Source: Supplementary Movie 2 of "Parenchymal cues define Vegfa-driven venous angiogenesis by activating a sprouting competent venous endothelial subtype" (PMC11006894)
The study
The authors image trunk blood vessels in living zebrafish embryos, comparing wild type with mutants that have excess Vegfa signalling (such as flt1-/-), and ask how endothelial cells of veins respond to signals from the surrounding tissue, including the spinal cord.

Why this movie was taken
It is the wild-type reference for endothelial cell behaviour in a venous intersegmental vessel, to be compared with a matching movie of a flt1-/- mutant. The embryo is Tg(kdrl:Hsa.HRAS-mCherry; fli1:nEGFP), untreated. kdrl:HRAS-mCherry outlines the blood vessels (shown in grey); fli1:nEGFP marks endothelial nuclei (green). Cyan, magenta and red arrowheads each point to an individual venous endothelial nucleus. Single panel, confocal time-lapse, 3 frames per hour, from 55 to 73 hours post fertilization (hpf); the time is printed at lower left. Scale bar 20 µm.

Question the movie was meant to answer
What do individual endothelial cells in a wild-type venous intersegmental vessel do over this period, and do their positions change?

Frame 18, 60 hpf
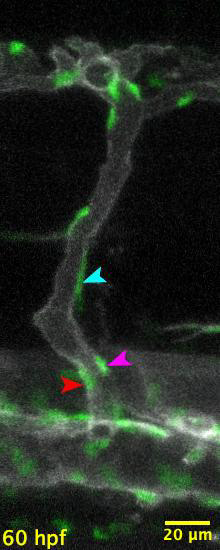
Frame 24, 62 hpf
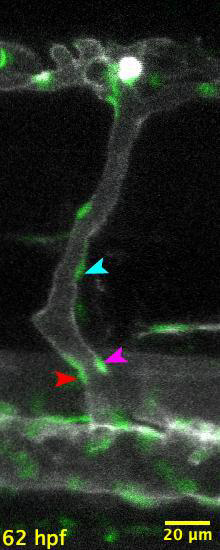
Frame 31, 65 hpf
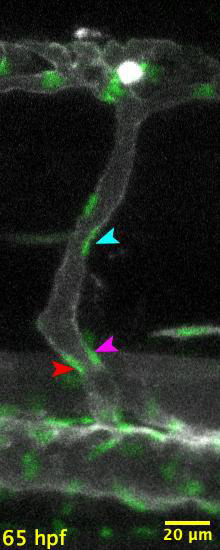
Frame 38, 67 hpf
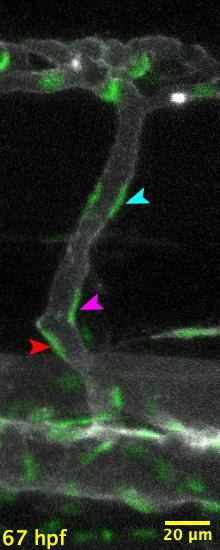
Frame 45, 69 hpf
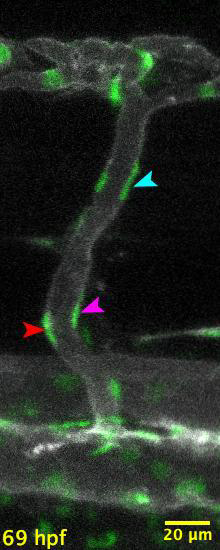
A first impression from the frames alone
The leading venous cell lingers at the myoseptum level, then speeds up dorsal to it. Seen: from about 63 to 65 hpf the cyan nucleus moves slowly near the level where the thin myoseptal process meets the trunk. It then covers nearly 25 µm in just over two hours once above it. The next nucleus up sits almost still just above this level, and the faint nucleus later moves down to it. Established: the horizontal myoseptum is a chemokine-rich boundary that guides lymphatic progenitors, and the spinal cord supplies Vegfa dorsally. Inference: the myoseptum may be a checkpoint, or the cell may enter a stronger Vegfa field above it. The bend in the trunk or crowding beside the next nucleus could equally cause the delay.

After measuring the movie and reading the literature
Climbing vein cell also pauses at other heights
One marked vein cell does slow beside a thin horizontal line and then speed up, but it makes similar stops and starts at other heights, it is the only cell in the movie followed across the line, and the line is probably not the lymphatic-guiding myoseptum.

What could not be tested comes first. Only one marked cell crosses the line, in one vessel, and no signalling reporter or myoseptum mutant is available, so the cause of its pause is unknown.

In the fish trunk, vein cells climb the intersegmental veins against blood flow and replace artery-derived cells. The first reader saw the leading, cyan-marked cell linger at a thin horizontal process and then accelerate, and suggested a myoseptal checkpoint or entry into stronger Vegfa.

The movement is real. Tracking the nucleus along the vessel gives 2.3 µm/h at frames 26-32, within 5 µm of the line, then 10.0 µm/h at frames 33-40. It survives four thresholds.

The checkpoint reading is not supported. Only one of this cell's five slow phases is at the line. A comparable stall lies 22 µm below it; along the path that one is slower, vertically slightly faster, so I do not rank them. The cell sprints at 12.4 µm/h just before the line and slows again 30 µm above it. Time near the line, nine frames, is not beyond shuffled tracks (P=0.18), though only about 16% of heights hold the cell as long, so a weak local effect remains possible. All three marked nuclei here, and two of four tracked in the flt1 mutant, show both slow and fast hours; the other two mutant nuclei stayed slow. Ordinary stop-and-go migration is the simplest account. Crowding by the nucleus above, which starts rising just before the cyan cell leaves, is the main rival. Vessel narrowing above the line and partial clustering of bursts in clock time also count against a purely random account.

The landmark is doubtful. The thin line lies 0.565 of the way from dorsal vessel to aortic roof. A brighter strand at 0.92, beside the bend, better resembles Movie 4's strong flt4-positive strand at 0.82-0.87, while the thin line resembles a weaker one at 0.59-0.62. I infer that the likely myoseptum is about 42 µm more ventral; tilt leaves doubt.

An alternative, that cells dwell at that bend, failed its own test in all three cells (P=0.09, 0.56, 0.24).

Supplementary Fig. 9a appears to show this very vessel and these cells; 9b-c plot paths and total distance without a time axis. Fig. 4 does the same for mutants. I found no speed or pause analysis. Upstream migration itself is established, as are phase-averaged speeds. What is left is a small description, so I score it low.

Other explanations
1. Crowding by the nucleus just dorsal, about 13%. For: it begins rising at about frames 29-33, just before cyan accelerates, and cyan slows again while beside it at 41-47. Against: the comparable stall at 16-22 was about 30 µm away, and cyan passes it at speed. One encounter, no perturbation.
2. Vessel geometry or lumen, about 7%. For: the wall bends at the line; rough width 27 µm above it fell from about 46 px at the start to 28-31 px at frames 23-29, and was mostly 34-42 px from frame 34. Against: no consistent change 4.5 µm above the line; width is threshold-based and unusable at the line.
3. Myoseptal checkpoint or stronger Vegfa above it, about 5%. For: slow at, fast above. Against: fast just below, slow again 30 µm above, landmark doubtful. Untested: no signalling reporter.
4. A shared clock-time change, about 5%. For: fast windows start at frames 29-33 (magenta), 30-31 and 37 (red) and 32-38 (cyan), and in Movie 3 at 29-31, 35 and 41-42, so some clustering exists. Against: cyan also bursts at 21-24 and 46-50 when magenta and red do not.
5. Arrow or tracking artefact: unlikely for cyan, whose phases survive four thresholds. Magenta is less certain because a faint nucleus lies alongside.

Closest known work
Nearest, PMC6294260 (Nat Commun 2018; opened by keyword): venous flow promotes upstream endothelial migration in these vessels. Same process. Left as new: only a time-resolved stop-and-go description of a few nuclei.
PMC6737902 (Development 2019; opened by keyword): tracks cell height and gives upward speed averaged per remodelling phase; says lymphatic precursors lie at the horizontal myoseptum. Earlier stage; no speed by height found.
PMC6119192 (Nat Commun 2018; opened by keyword): oscillating, ratchet-like junctional lamellipodia, median 6 min; stepwise motion on a far shorter timescale.
PMC11856006 (2025; opened by keyword): nuclear migration at 63-75 hpf under high glucose, before/after displacement.
PMC9042226 (eLife 2022; not opened, search abstract only): lymphatic departure from the horizontal myoseptum; different cell type.

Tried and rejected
Arrowhead positions as a track: they jump (268 to 250 in one frame) and lag the nucleus. Whole-image drift correction: mixes growth and arrow changes. Vessel width at the line: line and vessel merge. Left-neighbour track after frame 39: swaps nuclei. Movie 3 nuclei B and C merge late, so only frames to 43-44 were used. Movie 5: tilted, no nuclei. My earlier claims that the stall below the line was stronger, and that cells dwell specially at the bend, were dropped after a check. A 4 h burst rhythm: four bursts in one cell, not claimed.

